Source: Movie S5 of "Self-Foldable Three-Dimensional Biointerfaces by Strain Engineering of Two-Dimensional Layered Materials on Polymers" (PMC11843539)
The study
The authors make thin films of a two-dimensional material (graphene, hexagonal boron nitride (hBN) or molybdenum disulfide) laminated with the polymer parylene-C. When released from the substrate, the films are designed to curl into small tubes called microrolls. The authors test them as scaffolds for heart muscle cells.

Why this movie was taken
It is the hBN example in a set of three calcium recordings, one per material. Cardiomyocytes derived from human induced pluripotent stem cells (line WTC-11) were seeded on films with 8 × 8 µm pores every 40 µm, and cells could lie inside or outside the microrolls. Live cells were loaded with the calcium dye Cal-520 AM (green, brighter when calcium rises) and filmed on a fluorescence microscope with a stage-top incubator. Single panel with black side borders; no clock, scale bar or label marks the microrolls. The frame interval is not stated.

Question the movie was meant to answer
Does the calcium signal of the cells change over time, where in the field and with what timing, and does it differ between cells inside and outside the microrolls?

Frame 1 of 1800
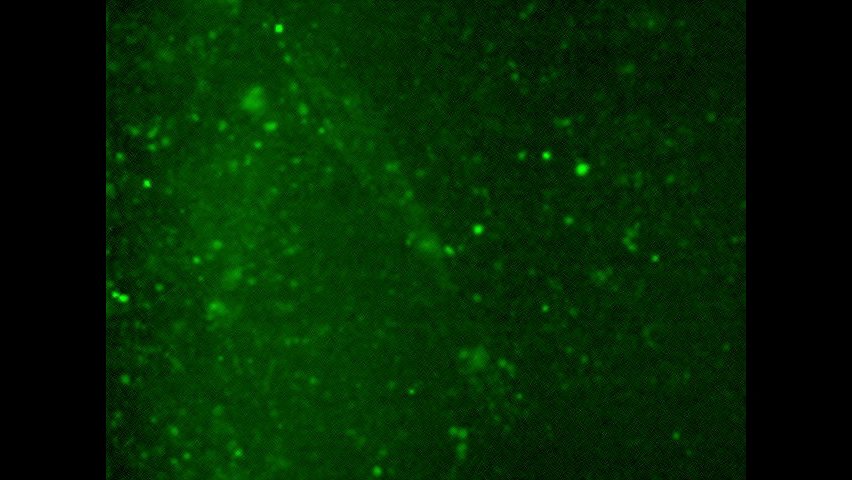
These are heart muscle cells derived from human stem cells, growing on and perhaps inside rolled hBN/parylene films. In such cells, an action potential opens L-type calcium channels, and the entering calcium triggers ryanodine receptors to release more from the sarcoplasmic reticulum. Cytosolic calcium then rises, myofilaments contract, and SERCA and the sodium-calcium exchanger clear it before the next beat. Immature stem-cell-derived cardiomyocytes often fire spontaneously, and gap junctions let a beat spread between coupled neighbours. Cal-520 reports that cycle, so the recording asks whether cells on this scaffold still cycle calcium, and whether those inside and outside the rolls do so together.

At this moment most of the culture gives a weak Cal-520 signal, with brighter small groups scattered through it; one frame cannot say which are resting and which are mid-transient. A broad, hazy zone is brighter than its surroundings, probably from a thicker or out-of-focus layer rather than higher calcium. Its slanting edge is a straight band that may be a film curled into a roll, although no label confirms it. The compact bright spots could be small live clumps of cells, rounded or dying cells, debris or trapped dye, and only their behaviour over time can separate these. No cell can yet be assigned to the inside or outside.

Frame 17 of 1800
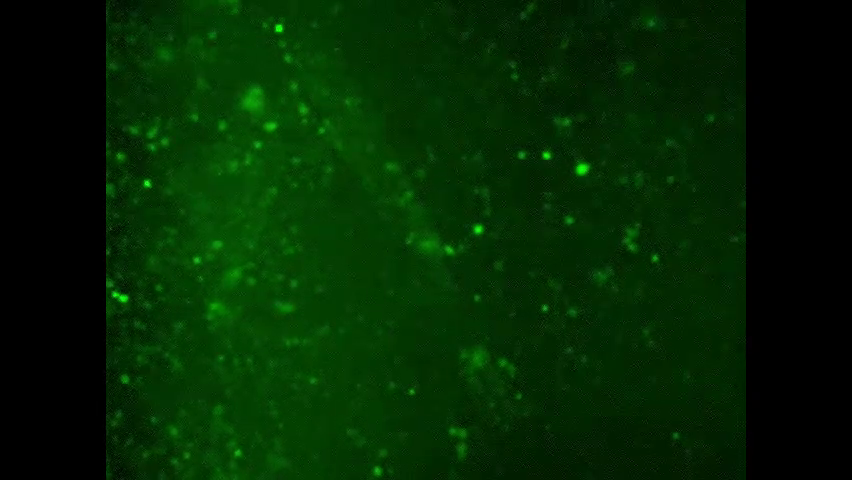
A few cell groups are already changing their calcium within these 17 frames, without a beat shared across the culture. An elongated group inside the hazy zone raises its Cal-520 signal by about a third by frame 17. Over the same frames a small group touching the diffuse cluster below the slanting edge dims from an already bright state, while the diffuse cluster itself stays bright. One group is therefore probably releasing calcium as another clears it, which fits separate spontaneous beats. In other human stem-cell-derived cardiomyocytes, such transients need L-type calcium entry, ryanodine-receptor release and SERCA reuptake (PMC3069979); this movie reports only the calcium.

The small cell just below the brightest neighbouring spots stays dim, so not every group is active. The brightest compact spots keep their place and brightness, which argues against a lamp or focus change and gives no sign of contraction pulling on the layer. The early loss of fine grain in the dim areas is video compression, not falling calcium.

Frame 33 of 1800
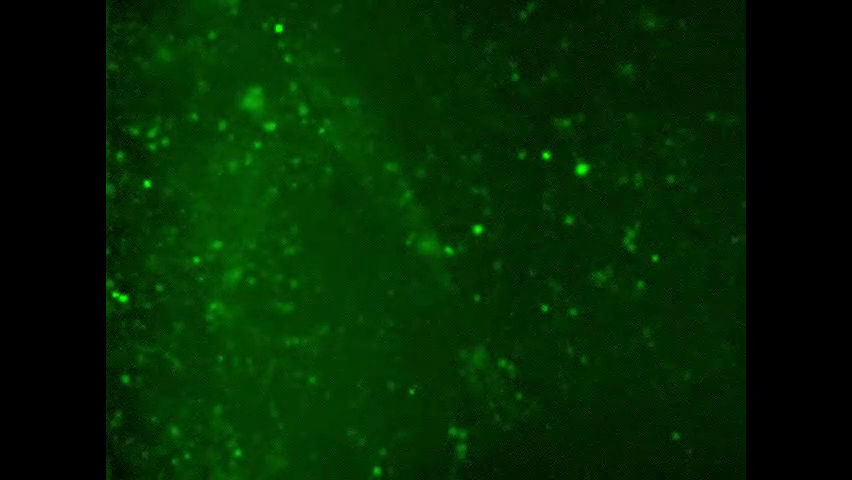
Several groups now go through calcium changes on separate schedules. A compact group beyond the brightest spot, well outside the hazy zone, completes a whole transient: Cal-520 rises from about frame 19, peaks near 22 and is almost back to rest by 33. The patch farther into the darker area then jumps to nearly twice its resting brightness between frames 28 and 33. Meanwhile the diffuse cluster below the slanting edge dims, and so does the elongated group in the hazy zone after its earlier rise. Rising and falling neighbours in the same frames rule out a shared lamp or focus change.

The weaker spot of the neighbouring pair in the darker area also dims by roughly a sixth while its brighter partner holds steady, so this compact spot may be a live clump clearing calcium rather than debris. Each group probably fires from its own pacemaker drive, with no front passing between them. The brightest spots hold their place, so there is no visible tug from contraction.

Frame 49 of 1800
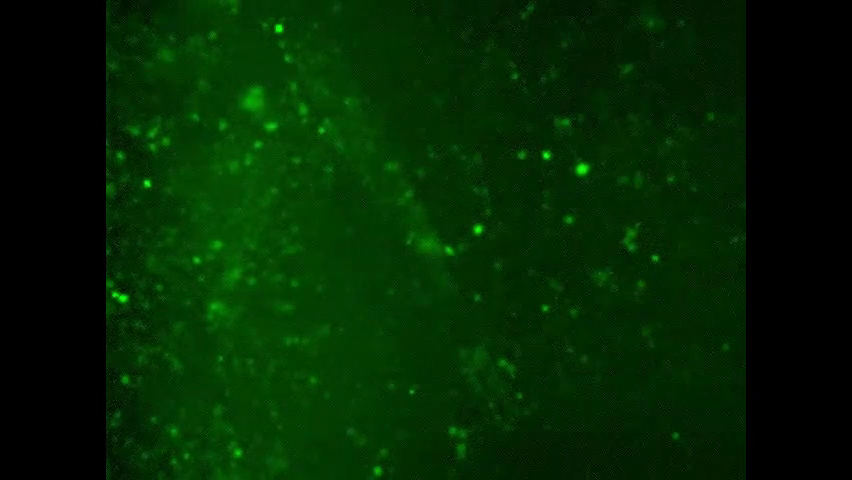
The active groups move to the clearing phase of their calcium cycles, each at its own point. The patch farther into the darker area peaks near frame 37 and is fading by 49. The diffuse cluster continues to dim towards a low, as SERCA and the sodium-calcium exchanger probably return its calcium to stores and outside the cell. In the opposite direction, the weaker spot of the neighbouring pair recovers most of its brightness, so its dip was a reversible calcium change rather than dye loss. A small spot on the border of the slanting band brightens slowly through the interval.

The compact group beyond the brightest spot rests between beats, and the cell below the bright neighbouring spots has not fired at all. This spread of states at one moment argues against effective gap-junction coupling across the field, though the groups may simply not touch. The brightest compact spots keep their positions, so no contraction is visibly pulling on the layer. Groups in the hazy zone and outside it both change, but roll walls cannot be assigned.

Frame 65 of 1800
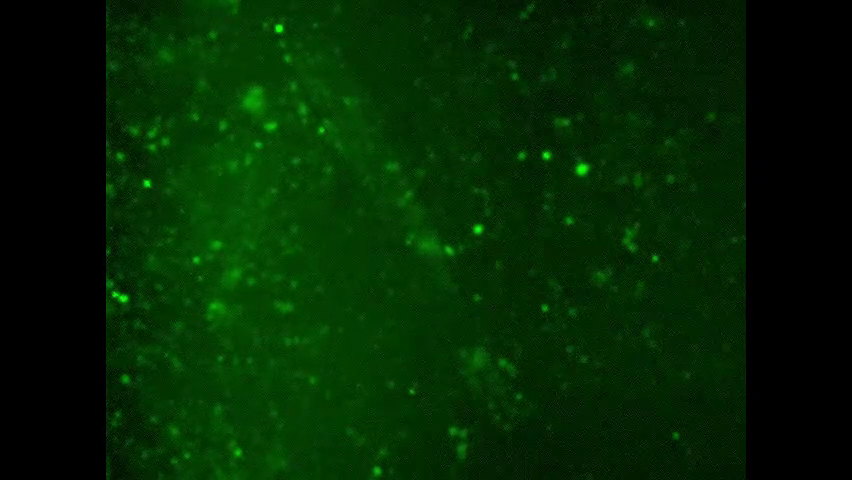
The first repeat beats appear, so these groups have rhythms of their own. The compact group beyond the brightest spot peaks again near frame 55, about 33 frames after its first peak. The elongated group inside the hazy zone peaks again near 58, about 39 frames after its own. The diffuse cluster reaches its low and then raises its Cal-520 signal sharply at about 64, while the patch farther into the darker area is still fading. The spot on the slanting band keeps brightening slowly.

Different recurrence in groups seen under the same light fits independent pacemaking in small clumps of cardiomyocytes, each releasing sarcoplasmic reticulum calcium when its own membrane reaches threshold. In other cardiomyocyte cultures a coupled beat raises Cal-520 across many neighbours at once; nothing of that kind occurs here. The brightest compact spots hold position, so no contraction visibly pulls on the layer. Cells in the haze and outside it are both active, but without visible roll walls neither can be called inside or outside.

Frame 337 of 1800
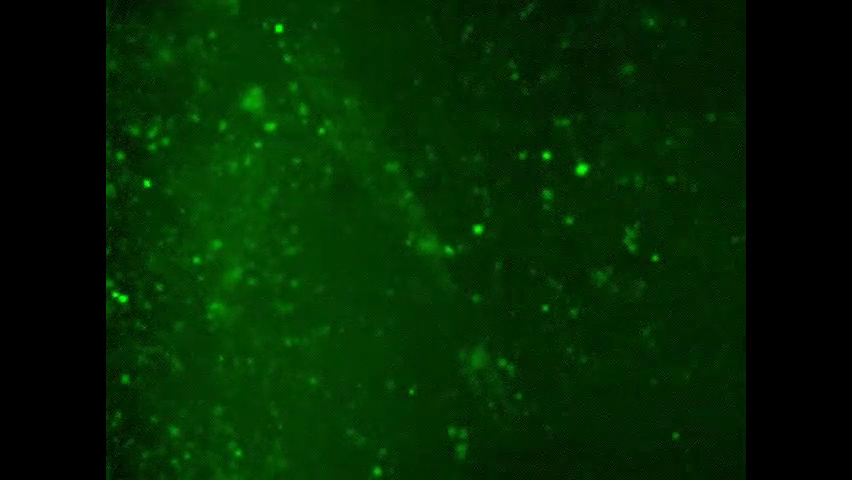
Individual groups keep cycling calcium locally, and a previously silent cell joins them. The small cell or cluster just below the brightest neighbouring spots stays dim until about frame 202, then fires abruptly, with further rises near 265 and 322. Each one climbs within about 12 frames and fades more slowly. The patch farther into the darker area fires near 124, 223 and 301, while the diffuse cluster below the slanting edge repeats every 63–69 frames. In the hazy zone the elongated group repeats about every 40 frames, so blur has not hidden activity there. The brightest compact spots stay steady, arguing against a general illumination or focus change.

Probably each group releases sarcoplasmic reticulum calcium on its own rhythm, then clears it with SERCA and the sodium-calcium exchanger. Their offset timing suggests weak or absent coupling between groups. The silent cell may have drifted up to its firing threshold, since nothing in the field visibly triggers it. Groups in the haze and outside it both cycle, but roll walls remain unassigned.

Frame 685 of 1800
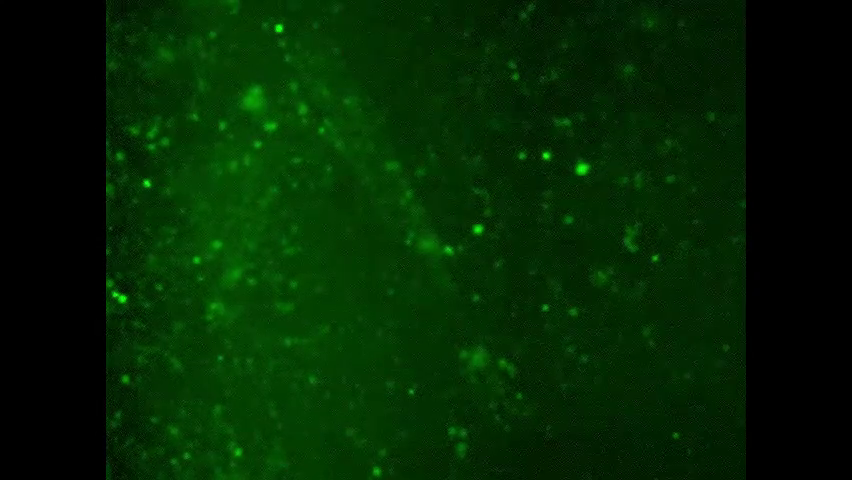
Separate groups still cycle calcium on their own schedules, with no culture-wide beat. The cell below the brightest neighbouring spots fires near frames 394, 460 and 538, then falls silent and is still dim at 685, so its firing comes in a run rather than as a steady rhythm. Deep in the hazy zone, a group that had been quiet from the start gives one strong transient at about 409, rising in under 10 frames and decaying over tens of frames. The elongated group there continues about every 40 frames.

The diffuse cluster below the slanting edge is low near 645–653, then regains Cal-520 signal by about 670, one cycle of its regular rhythm. The patch farther into the darker area brightens around 629–637 and fades by about 669. The brightest compact spots stay steady and in place, so neither a lamp change nor a general focus shift explains this. Each group probably releases and re-sequesters its own calcium, with little coupling between groups, although cell type is unproven. Cells in the haze are clearly active, but inside and outside a roll cannot be told apart.

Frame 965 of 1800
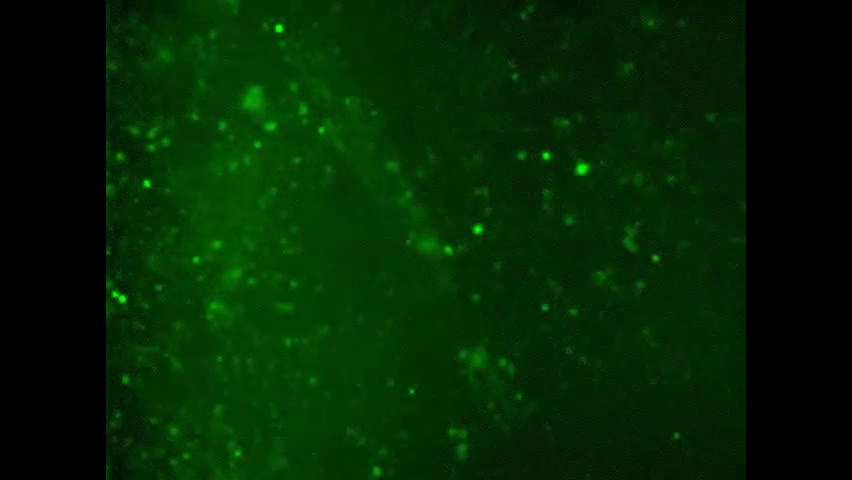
The cell below the brightest neighbouring spots resumes firing after a pause of about 190 frames between onsets, with transients near 730, 796 and 931. The last has a shape that would fit calcium-induced calcium release: the cell is quiet at 925, bright by 933–941, and fades through 949–965. That rapid rise and slower decay suggests ryanodine receptors opening together, followed by clearance through SERCA and the sodium-calcium exchanger. The long pause had not weakened it, because the first transient afterwards is about as bright as those before.

The diffuse cluster is dim around 917–933 and rises at about 940, keeping its regular spacing of 66–69 frames. The patch farther into the darker area is visible at 901, dim by 909, and returns at 965. In the hazy zone, the sparse group fires its second strong transient at about 802. These staggered times, beside steady compact spots, favour local activity with little effective coupling. The hazy zone is active too, but the rolls are still not identified.

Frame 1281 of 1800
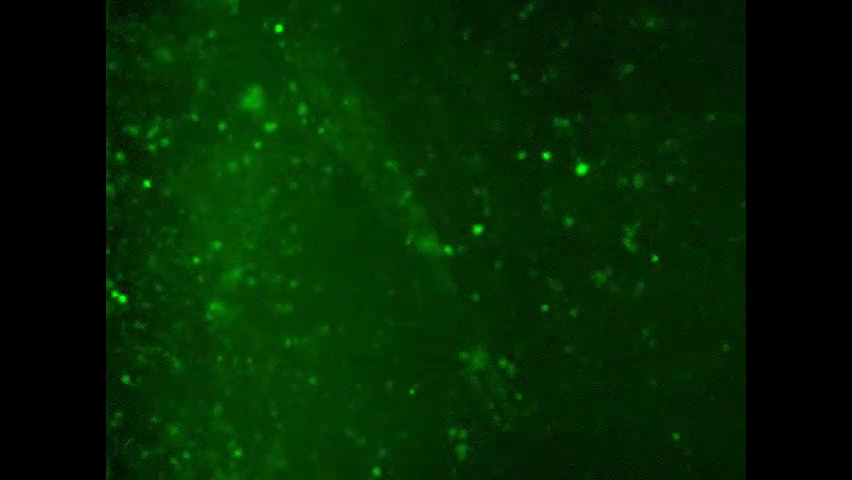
The same groups are still cycling calcium, so their release and reuptake machinery keeps working late in the recording. The cell below the brightest neighbouring spots fires near frames 982, 1075, 1150 and 1234, each time rising faster than it decays. The patch farther into the darker area fires near 1045, 1165 and 1255. The patch therefore follows the cell by anything from about 15 to 90 frames, which argues against a fixed signal passing between the two.

The diffuse cluster is much more regular, rising every 66–69 frames throughout. Its transients are broad, so it is bright to about 1241, dim at 1249–1273 and bright again by 1281. The cell's phase against the cluster shifts because the cell's intervals vary while the cluster keeps time; the two are not tightly coupled. In the hazy zone, the elongated group and others continue their own repeating transients. The brightest compact spots remain steady, against a focus change. Activity on both sides of the slanting edge is clear, but which cells lie inside a roll is not.

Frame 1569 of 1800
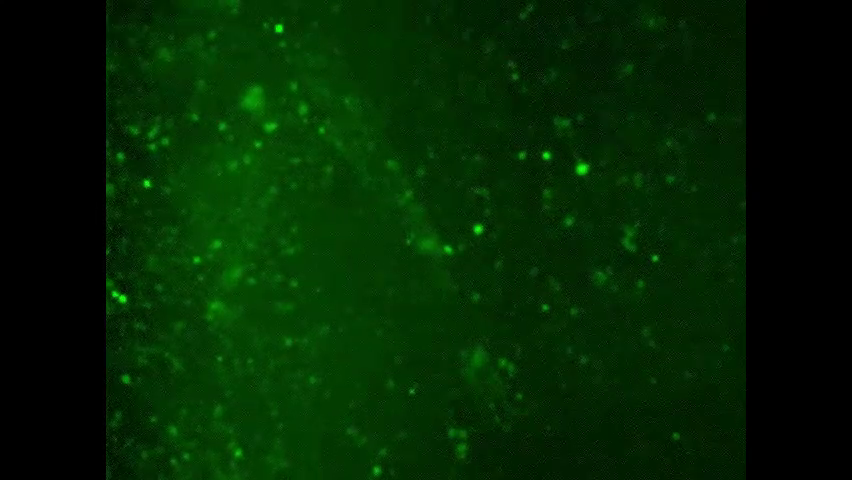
The cell below the brightest neighbouring spots takes its longest pause, about 300 frames between onsets, while its neighbours keep beating. It stays dim from the end of its last transient until about frame 1537, then fires abruptly and decays through 1569 at its usual brightness. During that silence the patch farther into the darker area fires near 1351 and 1453, and again at about 1552. The diffuse cluster rises near 1348, 1411, 1477 and 1543. Beats elsewhere therefore neither drive this cell nor depend on it, which is strong evidence against firm coupling. The order of cell before patch around 1537–1552 is probably coincidence.

In the hazy zone, the sparse group gives its third strong transient at about 1387, and the elongated group continues about every 40 frames. With the brightest compact spots steady, calcium release and clearance evidently persist locally without a shared beat. The cell's pacemaker drive may hover near threshold, though the movie reports only calcium. Roll walls are unassigned, leaving inside and outside uncompared.

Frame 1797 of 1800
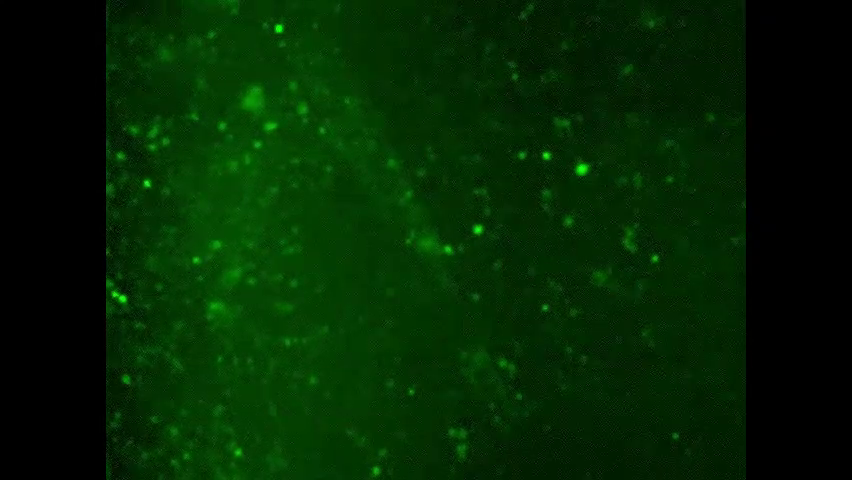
The same local groups are still releasing and clearing calcium as the recording ends, but not as one beat. The cell below the brightest neighbouring spots fires near frames 1615, 1723 and 1768, and is decaying at 1797. The last two onsets are only about 45 frames apart, its shortest interval, and the second starts before calcium has fully cleared yet reaches the usual peak. The diffuse cluster rises at about 1741, fades from about 1773 and is dim at 1797.

The patch farther into the darker area fires near 1660 and again at about 1759, after one of the cell's transients and just before the next, so the two keep no fixed order. Separate rhythms are likelier than coupling. Groups in the hazy zone also continue, the elongated one still about every 40 frames. With the brightest compact spots steady, local calcium cycling evidently persists to the end, although the cell types are unproven. Activity lies on both sides of the slanting edge, but no roll wall is marked, so this movie cannot compare cells inside and outside.

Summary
In stem-cell-derived cardiomyocytes, calcium entry normally triggers sarcoplasmic reticulum release through ryanodine receptors; SERCA and the sodium-calcium exchanger then clear it. Here at least 23 small cells or groups cycled calcium, most of them from the first frames to the last, with no culture-wide beat. Each kept its own timing. A compact group beyond the brightest spot repeated about every 33 frames, an elongated group inside the hazy zone about every 40, the weaker spot of the neighbouring pair about every 51, the diffuse cluster below the slanting edge every 63–69, and the patch farther into the darker area about every 96. A spot on the slanting band oscillated slowly, about every 104. The cell below the brightest neighbouring spots was silent until about frame 200, then fired 17 abrupt transients in runs. Another group, in the haze, fired only three times, near 409, 802 and 1387. The brightest compact spots stayed steady, probably debris, dying cells or trapped dye.

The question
The movie answers partly. Calcium does change over time, in the hazy zone and on its band (at least 8 groups) and in the darker area beyond (at least 15). Timing is local: across all pairs of these groups, activity was no more aligned than chance, and when the cell paused at about 1285–1537 the patch and the cluster kept firing. The groups may be poorly coupled or simply not in contact. The inside-versus-outside comparison is not answered. The straight slanting band may be a roll, but nothing marks its walls, so groups in the haze and outside cannot be equated with inside and outside. Without a frame interval, no rate in seconds can be given.

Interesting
First, the cell below the bright spots fires in runs, with onsets mostly 45–135 frames apart and pauses of about 190 and 300 frames. Its pacemaker drive may hover near threshold, or calcium load may need to rebuild. Some sinoatrial cells also switch between firing and non-firing modes (reviewed in PMC9541716). The pattern is clear but its cause is uncertain; simultaneous voltage and calcium imaging, with If or sodium-calcium exchanger blockers, could test it.

Second, its transients reach nearly the same peak after a 45-frame interval as after a 303-frame pause. This could mean that release is all-or-none and stores refill within the shortest interval. Confidence is moderate for the similar peaks, because the video is compressed, and low for the cause; measure ΔF/F in raw data and test store content with caffeine.

Third, neighbouring groups differ greatly in regularity. The diffuse cluster's intervals vary by only about 3%, whereas the cell's vary by about 65%. More cells averaging their drive within the cluster could steady its rhythm, or the groups could differ in cell type or pacemaker channels. Confidence is high for the difference, low for the cause; cardiac troponin and connexin-43 staining afterwards, and gap-junction block, would help separate these.

